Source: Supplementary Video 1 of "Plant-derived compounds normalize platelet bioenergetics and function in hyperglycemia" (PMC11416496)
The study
The authors take blood from healthy volunteers, expose platelets or platelet-rich plasma to normal or high glucose with or without polyphenols such as resveratrol, and test platelet energy metabolism, platelet function and clot structure in vitro.

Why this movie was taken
It is one of a pair of flow-chamber recordings in normal glucose (5 mM), one without and one with 20 µM resveratrol (15 min pre-incubation). Which one this is remains unsure: its legend mentions resveratrol, but the pairing with Video 2 suggests it may be the untreated control. Washed platelets stained with DIOC6(3) (green) are mixed with washed, unlabelled red blood cells (40% haematocrit) and perfused through a collagen-coated microchannel at 1500 per second. One section of the channel is recorded for 5 min. Single panel; no clock or scale bar; many frames are repeats.

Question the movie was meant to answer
Do platelets deposit on the collagen-coated surface under arterial shear, and if so when, where and how much?

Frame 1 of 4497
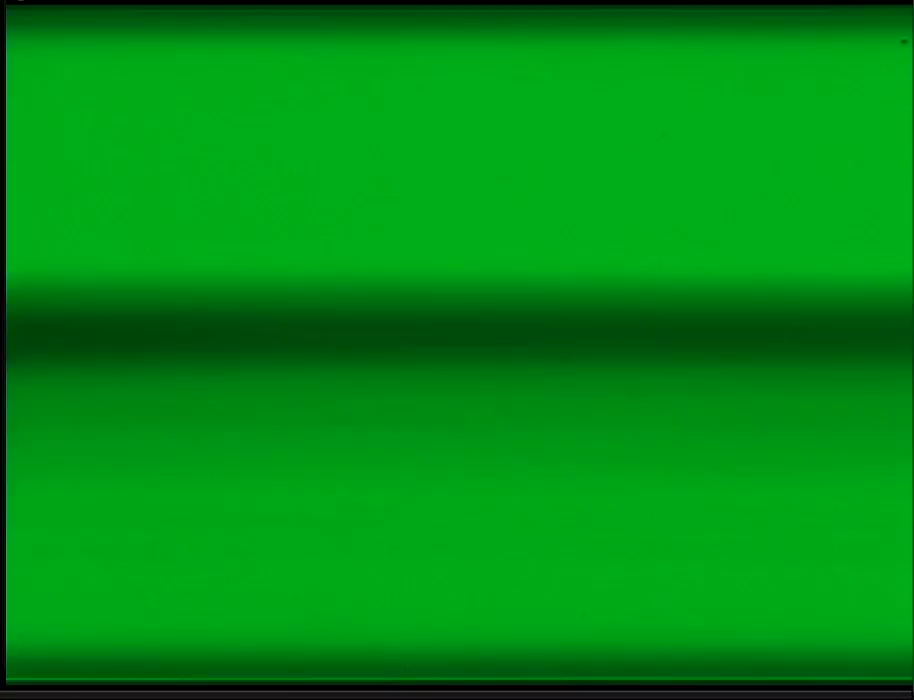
Washed human platelets meet collagen here under arterial shear, in a reconstituted blood that lacks most plasma proteins. Red cells, unlabelled and at 40% haematocrit, normally crowd the channel core and push platelets toward the wall. From other work, at about 1500 per second platelets are first slowed by GPIb binding to von Willebrand factor on collagen. GPVI and integrin α2β1 then signal and anchor them, and released ADP and thromboxane with activated αIIbβ3 recruit further layers. With plasma washed away, von Willebrand factor and fibrinogen probably come largely from platelet granules. The experiment asks whether platelets in 5 mM glucose can complete these steps; whether resveratrol is present is unresolved.

No platelet deposit is evident yet: the DIOC6(3) signal is diffuse, without the discrete spots or clumps that arrested platelets would form, even in the close-up. This lipophilic cationic dye accumulates in membranes and mitochondria, so it reports where platelets are, not whether they are activated. The haze probably comes from moving or out-of-focus platelets and background dye, though one frame cannot prove that flow has begun. The dark lengthwise strip runs along the midline, where flow is fastest, is slightly darker toward one end, and also opens the paired recording. It is therefore probably the first tongue of incoming red-cell suspension rather than a platelet-free zone.

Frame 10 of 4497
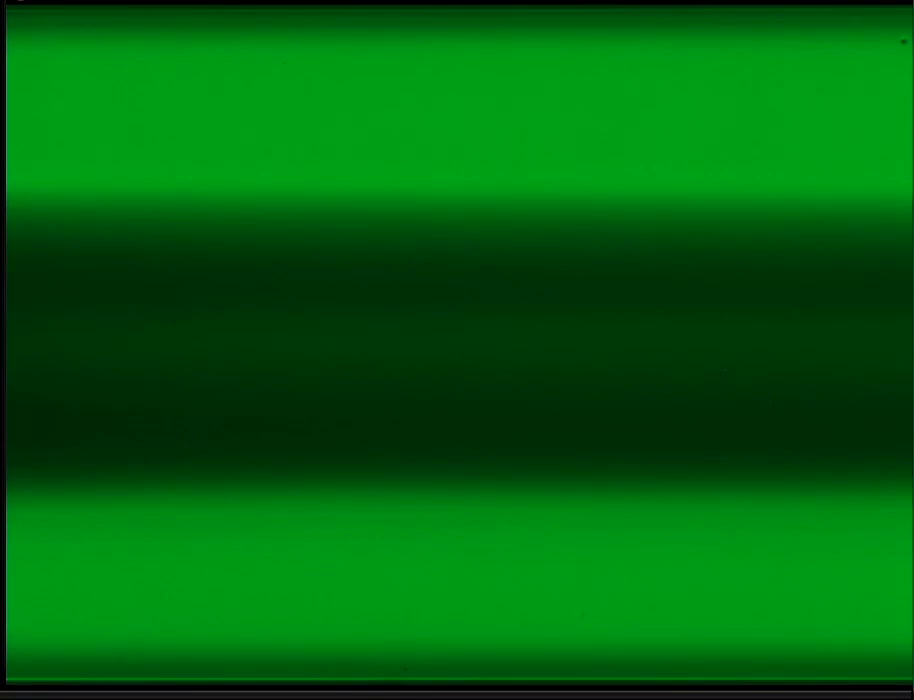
The fluid in the channel is probably being exchanged, with the red-cell suspension moving in along the fast central stream and the earlier, brighter fluid lingering in slower flow near the side walls. The low-signal core has widened from a narrow strip to more than a third of the channel within a few frames, running the full visible length with soft edges parallel to flow. Laminar displacement predicts this pattern, because incoming fluid penetrates the midline first and spreads sideways later. Haemoglobin absorbs strongly in the blue and dense red cells exclude fluorescent fluid, so their arrival could dim the core even with labelled platelets present. The widening rules out a fixed band or channel structure, although one step alone does not exclude an illumination or exposure change.

No discrete DIOC6(3) spots that could be platelets hold position in the core or at its margins, so no platelet adhesion to collagen is visible yet, and the darkening does not show platelet loss.

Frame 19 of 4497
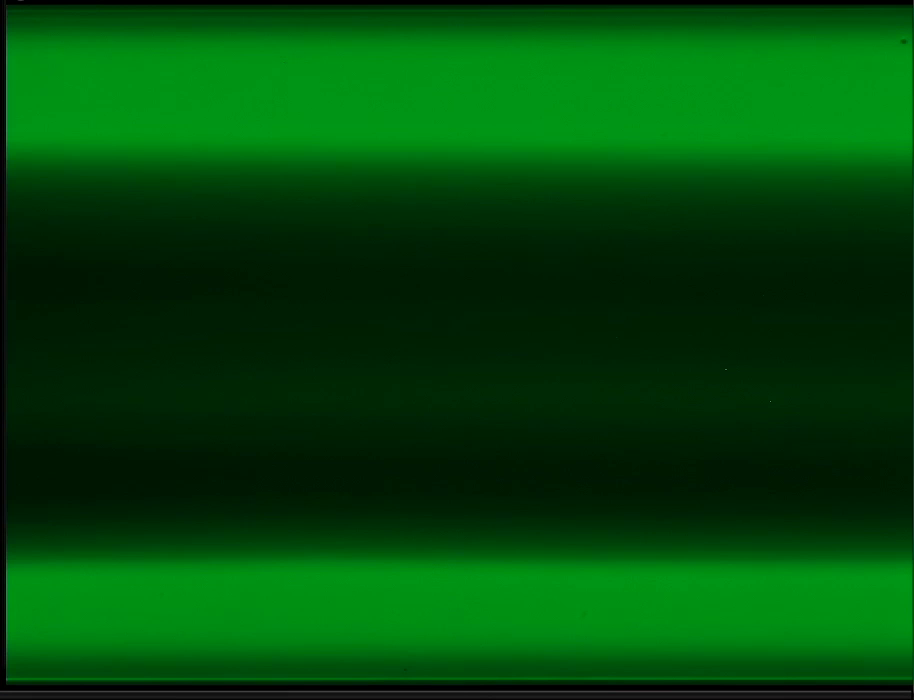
The incoming red-cell suspension is probably still displacing the earlier fluorescent fluid outward from the midline: the low-signal core now spans roughly 60% of the channel and has darkened, with most of the widening early in the interval. The fluid along both side walls dims only slightly. That favours displacement with light absorption by haemoglobin over a uniform exposure change, which should have dimmed the whole channel.

Two tiny pinpoints now stand out within the core because the background fell. They are bright camera pixels rather than tethered platelets: the same two appear at the same sensor positions in the paired recording, and they are white pinpoints, whereas a DIOC6(3)-loaded platelet would be a soft spot in the dye channel alone. Platelets therefore show no detectable tethering to collagen yet, which is expected while the red-cell suspension is still arriving.

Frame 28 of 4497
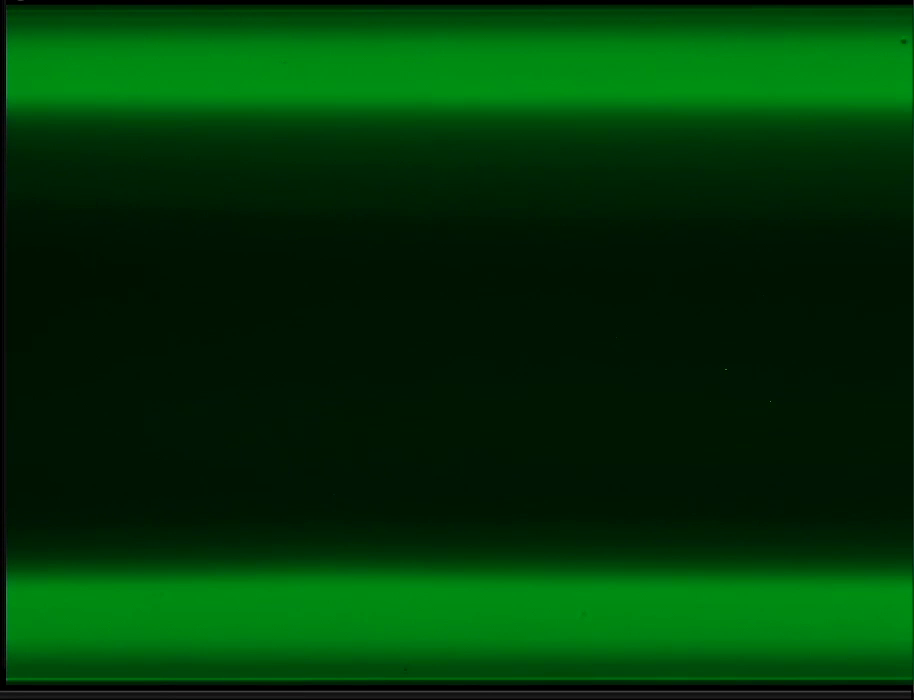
The red-cell suspension has probably nearly finished replacing the earlier fluorescent fluid in the core, leaving it only in the slow layers along the side walls. The core now spans roughly two-thirds of the channel, and the faint residual glow along its middle has gone. Most of this came as a quick step early in the interval. One side layer thinned much more than the other, so the incoming stream is not symmetric, perhaps because of how it entered the channel.

The darker core should make arrested, DIOC6(3)-loaded platelets easier to see, yet none appear; the only fixed points are the two camera pixels. The absence of deposits is uninformative about resveratrol, since platelets from the new suspension have probably had very little time on collagen.

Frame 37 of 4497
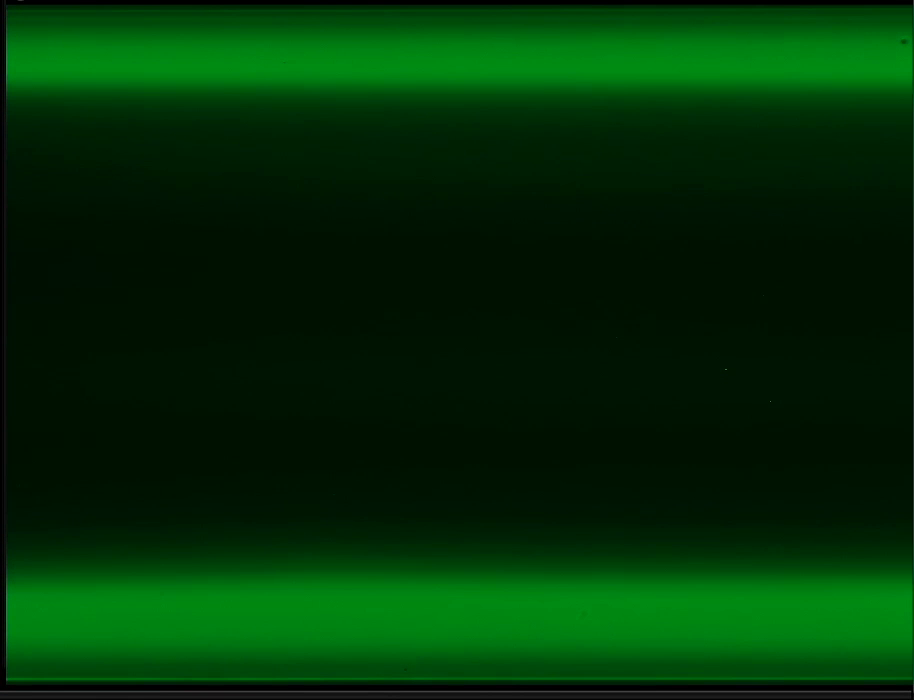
The red-cell suspension has pushed a little further toward one side wall, trimming the layer of earlier fluorescent fluid there by perhaps a quarter, while the layer along the opposite wall barely changes. The low-signal core now spans about 70% of the channel. Uneven trimming favours shifting fluid over an exposure change, which should affect both sides. The layer gave way in one early step and then held. Because many frames are repeats, that step may be just one new image and says little about flow speed.

The bright layers probably persist because drag from the side walls slows the fluid there, although a lasting red-cell-poor margin could look similar.

Platelets still show no detectable arrest on collagen: the darkened core gains no DIOC6(3) spots or clumps, and the two pinpoints stay fixed without growing, consistent with artefact or debris. Tethering and recruitment, if they occur, have yet to become visible.

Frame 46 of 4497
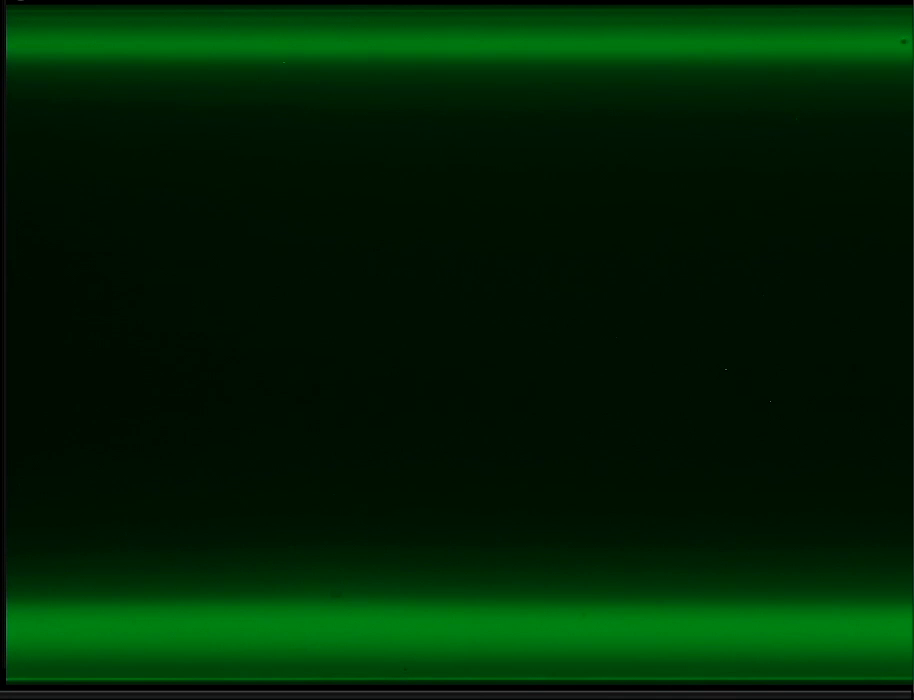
The red-cell suspension is probably now washing out the slow fluid along both side walls. Each fluorescent layer loses roughly a third of its width, and the low-signal core reaches nearly 80% of the channel. Most of this happens in one early step, after which the layer that was already thinner narrows and dims a little more. Continued erosion supports slow clearance of earlier fluid held back by wall drag, and weakens my alternative of a lasting red-cell-poor margin. With both sides retreating together, the entering stream also looks less lopsided than before.

The retreat uncovers one more fixed pinpoint at the inner edge of the thinner layer. It is another camera pixel, present at the same place in the paired recording, that the bright fluid had hidden, not a first captured platelet. Platelets still form no recognisable deposit, probably because the new suspension has only just covered most of the collagen.

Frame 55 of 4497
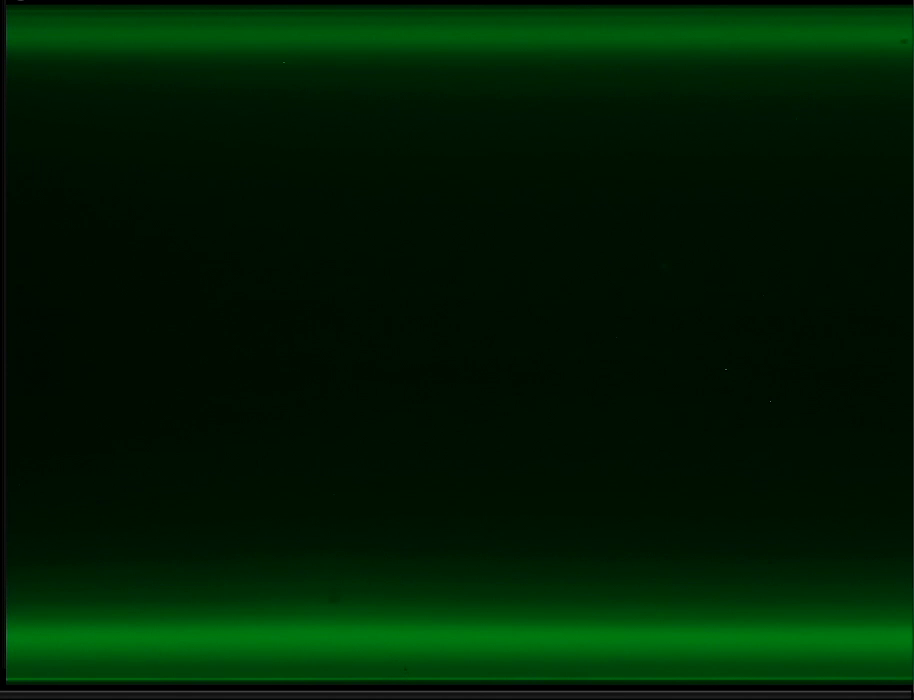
The red-cell suspension is still clearing the slow fluid along the side walls. The thicker fluorescent layer loses roughly a quarter of its width at its inner edge while its middle stays bright, and the thinner one narrows slightly and clearly dims. The low-signal core now fills about 85% of the channel. Dimming of the thinner layer suggests that dye-bearing fluid there is now being diluted or shaded by red cells, while the other wall still holds a less mixed remnant.

Platelets still show no clear DIOC6(3)-labelled deposit: the three fixed pinpoints are camera pixels, and no softer spot of the kind a platelet would give stands out above the background. Collagen at the margins has probably only just met the new suspension, so this remains too early to judge adhesion.

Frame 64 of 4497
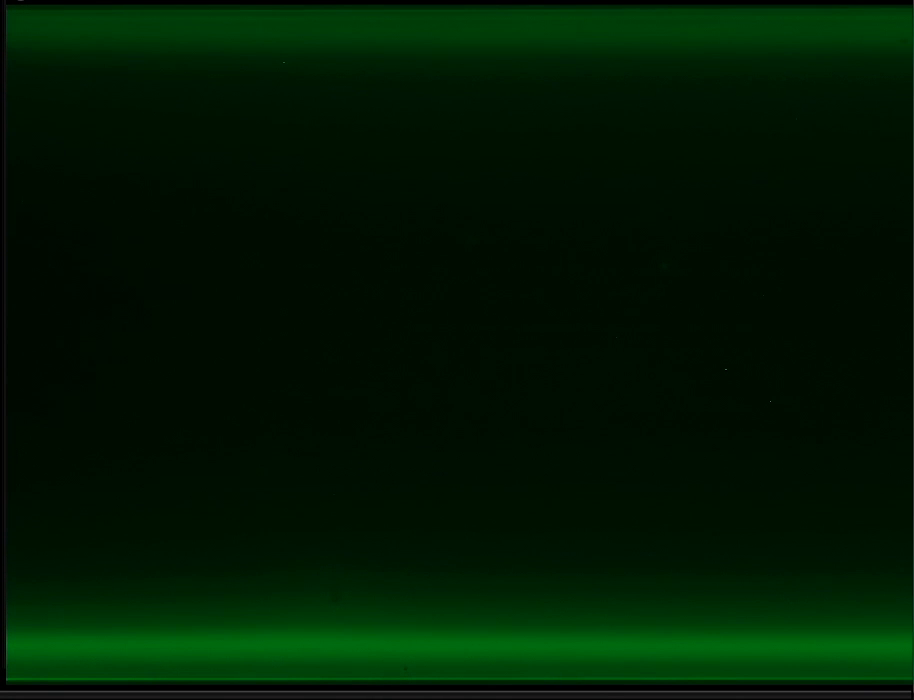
The remaining slow fluid is still being cleared, but it appears to be going differently at the two side walls. Along one wall the fluorescent layer loses roughly a third of its brightness while barely narrowing, as expected if red cells and fresh suspension are now mixing into it and diluting or shading its dye. Along the other, the layer's inner edge and bright crest shift toward the wall and dim only modestly, so a less mixed remnant is still being peeled away. This continues the pattern I described before, and the unequal dimming again argues against a simple exposure change.

Platelets still form no recognisable deposit on collagen. The three pinpoints keep their places without growing, which further favours artefact or debris. One very faint, soft patch near mid-channel, barely above background and hinted at before, is slightly clearer. It could be a first captured platelet, but only persistence or growth in DIOC6(3) signal would show that.

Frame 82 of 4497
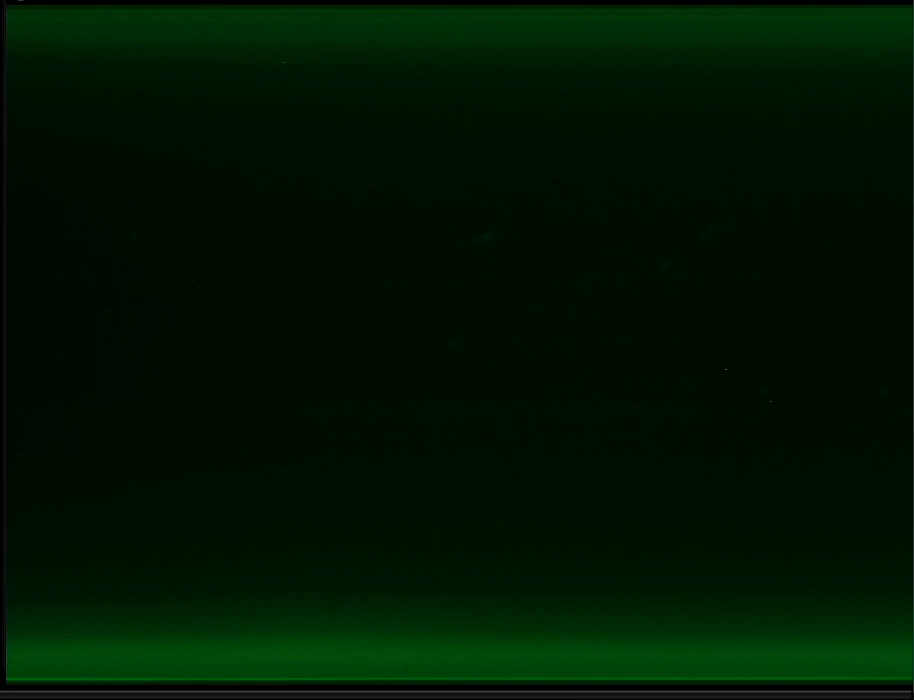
Platelets are probably now making their first detectable contacts with collagen. Several soft DIOC6(3) spots appear in mid-channel, and at least three hold position for roughly half a second to a second, including the faint patch I flagged earlier. Each is broader and softer than the three fixed camera pixels, and the core barely darkened, so unmasking is an unlikely explanation. Free platelets would be swept away at this shear, so GPIb probably slows them on von Willebrand factor, with GPVI and α2β1 able to hold some of them longer. Contacts this short cannot yet be called firm adhesion.

One early spot vanishes, consistent with a brief tether that failed. The brightest shifts slightly along the flow axis, either a platelet creeping before firm arrest or a second landing beside it. None has become a clear aggregate.

The brighter wall layer dims by about a third and the other slightly, so clearance continues. Mid-channel collagen met the new suspension first, which may explain why spots appear there, though residual glow could hide platelets near the walls.

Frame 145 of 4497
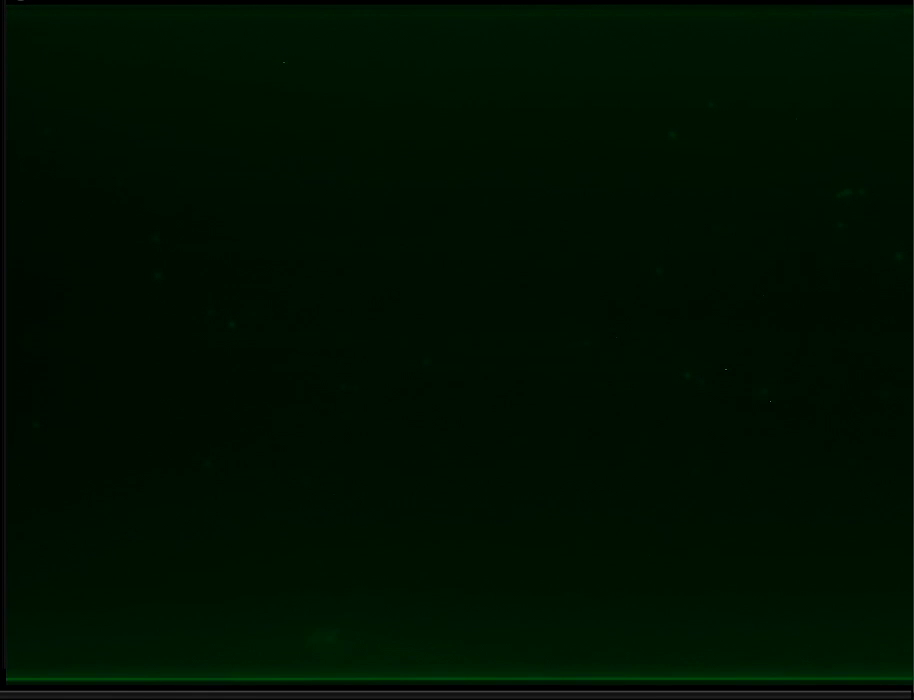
Platelets are passing from short-lived tethers to the first firm attachments on collagen. The brightest DIOC6(3) spot from before vanishes early, another fades by mid-interval and a third disappears for about two seconds, so GPIb–von Willebrand factor bonds probably let go before GPVI and integrins could secure those platelets. One of the first contacts, however, stays throughout.

New spots land across most of the channel width, and several hold for one to three seconds. Some of these creep a little along the flow axis, mostly toward the same end, as tethered platelets dragged downstream would; this gives a first hint of the flow direction. The best candidate for firm adhesion is a spot near the downstream end of the field that appears early in the interval, stays, and is joined by a close neighbour to make a short streak along the flow axis. That may be two or three platelets landing in line, though growth by recruitment is unproven.

The bright wall layers fade steadily to a weak, nearly even background, so clearance is almost complete. Near one wall a small pair of spots lands late and then smears into a soft patch, as expected if the captured platelets are slipping; the glow there falls too little for simple unmasking.

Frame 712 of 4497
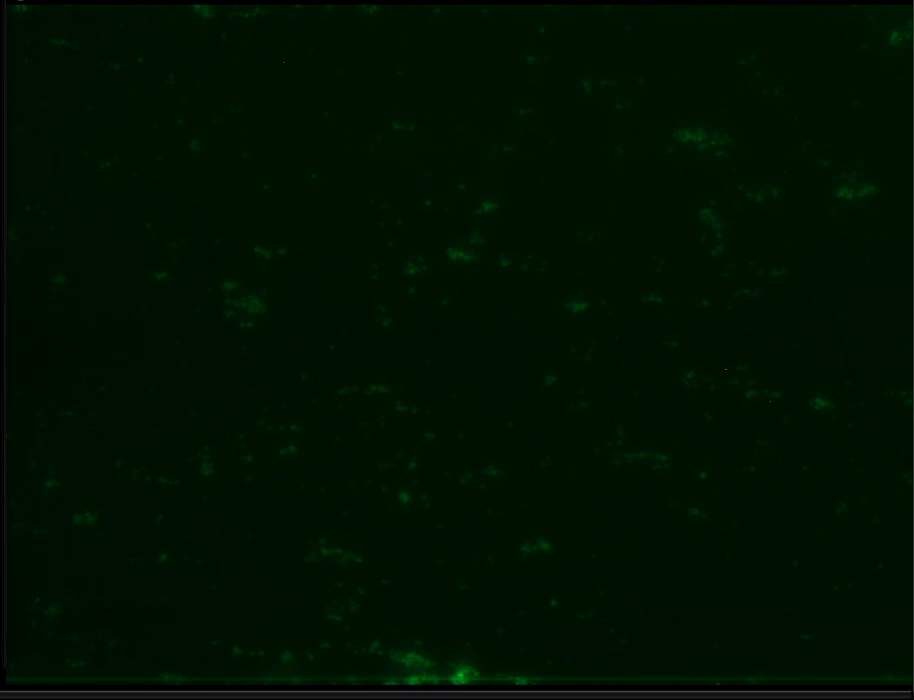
Platelets have moved from brief tethering to firm adhesion and local recruitment on collagen. The earlier short streak keeps its place and brightens, and DIOC6(3)-labelled deposits then accumulate steadily across most of the channel, to roughly 4–5% of the surface. Once established, many persist and gain neighbours, so GPVI and α2β1 are probably now securing platelets that GPIb slows. Several early spot positions now carry clusters, suggesting that those collagen sites are especially adhesive. Isolated spots that shift before settling move about three to four times more often toward one end of the channel than the other, so newly caught platelets are creeping downstream.

Most deposits remain small, granular groups, often lengthened along the flow. Platelets may be landing in the slow wake of those already attached, lining up on collagen fibres, or binding through αIIbβ3 after ADP and thromboxane release. The brightest deposit grows against one side wall from about 20 s onward, where corner shear is lower or collagen may be denser; it may be multilayered, but brightness alone cannot prove that.

The early fluorescent fluid has cleared, but falling background cannot explain continued growth afterward. The slipping pair near that wall probably re-attached: just after the patch leaves its first position, a pair of the same spacing appears slightly downstream, and then holds. Most collagen remains uncovered.

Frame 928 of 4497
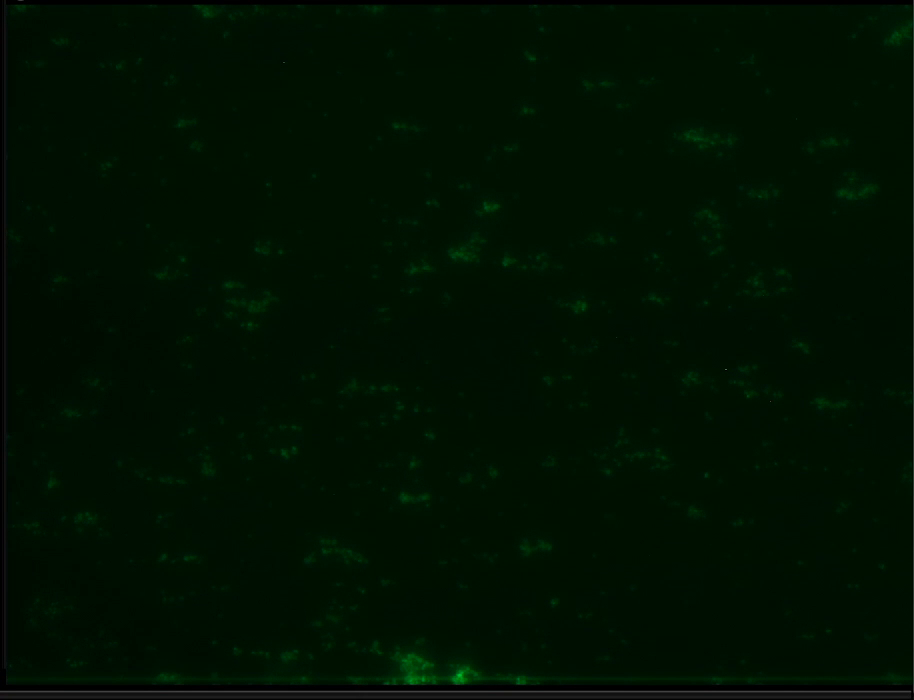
Platelets continue to accumulate on collagen, mostly by seeding new sites and lengthening existing deposits; coverage rises by about half, to some 6–7% of the surface. Several DIOC6(3)-labelled groups appear in sparsely covered areas during the first half of the interval and then persist, as expected if GPVI and α2β1 are securing newly caught platelets. Most older deposits keep their places, so adhesion now outlasts detachment at many sites.

Clusters extend along the flow axis chiefly toward one end of the channel: new signal lies on that side of existing groups nearly three times as often as on the other. Isolated platelets creep toward the same end, which marks it as downstream. That favours capture in the wake of attached platelets, or creep into it, over chance alignment of collagen fibres. One compact cluster lengthens early while its bright centre dims, so some platelets may have slid or been re-caught rather than newly recruited.

The deposit at the side wall fills in and brightens, mainly early, probably through ADP, thromboxane and αIIbβ3-dependent cohesion. Elsewhere brightness rises little, suggesting mostly thin, loosely packed groups, and most collagen remains uncovered.

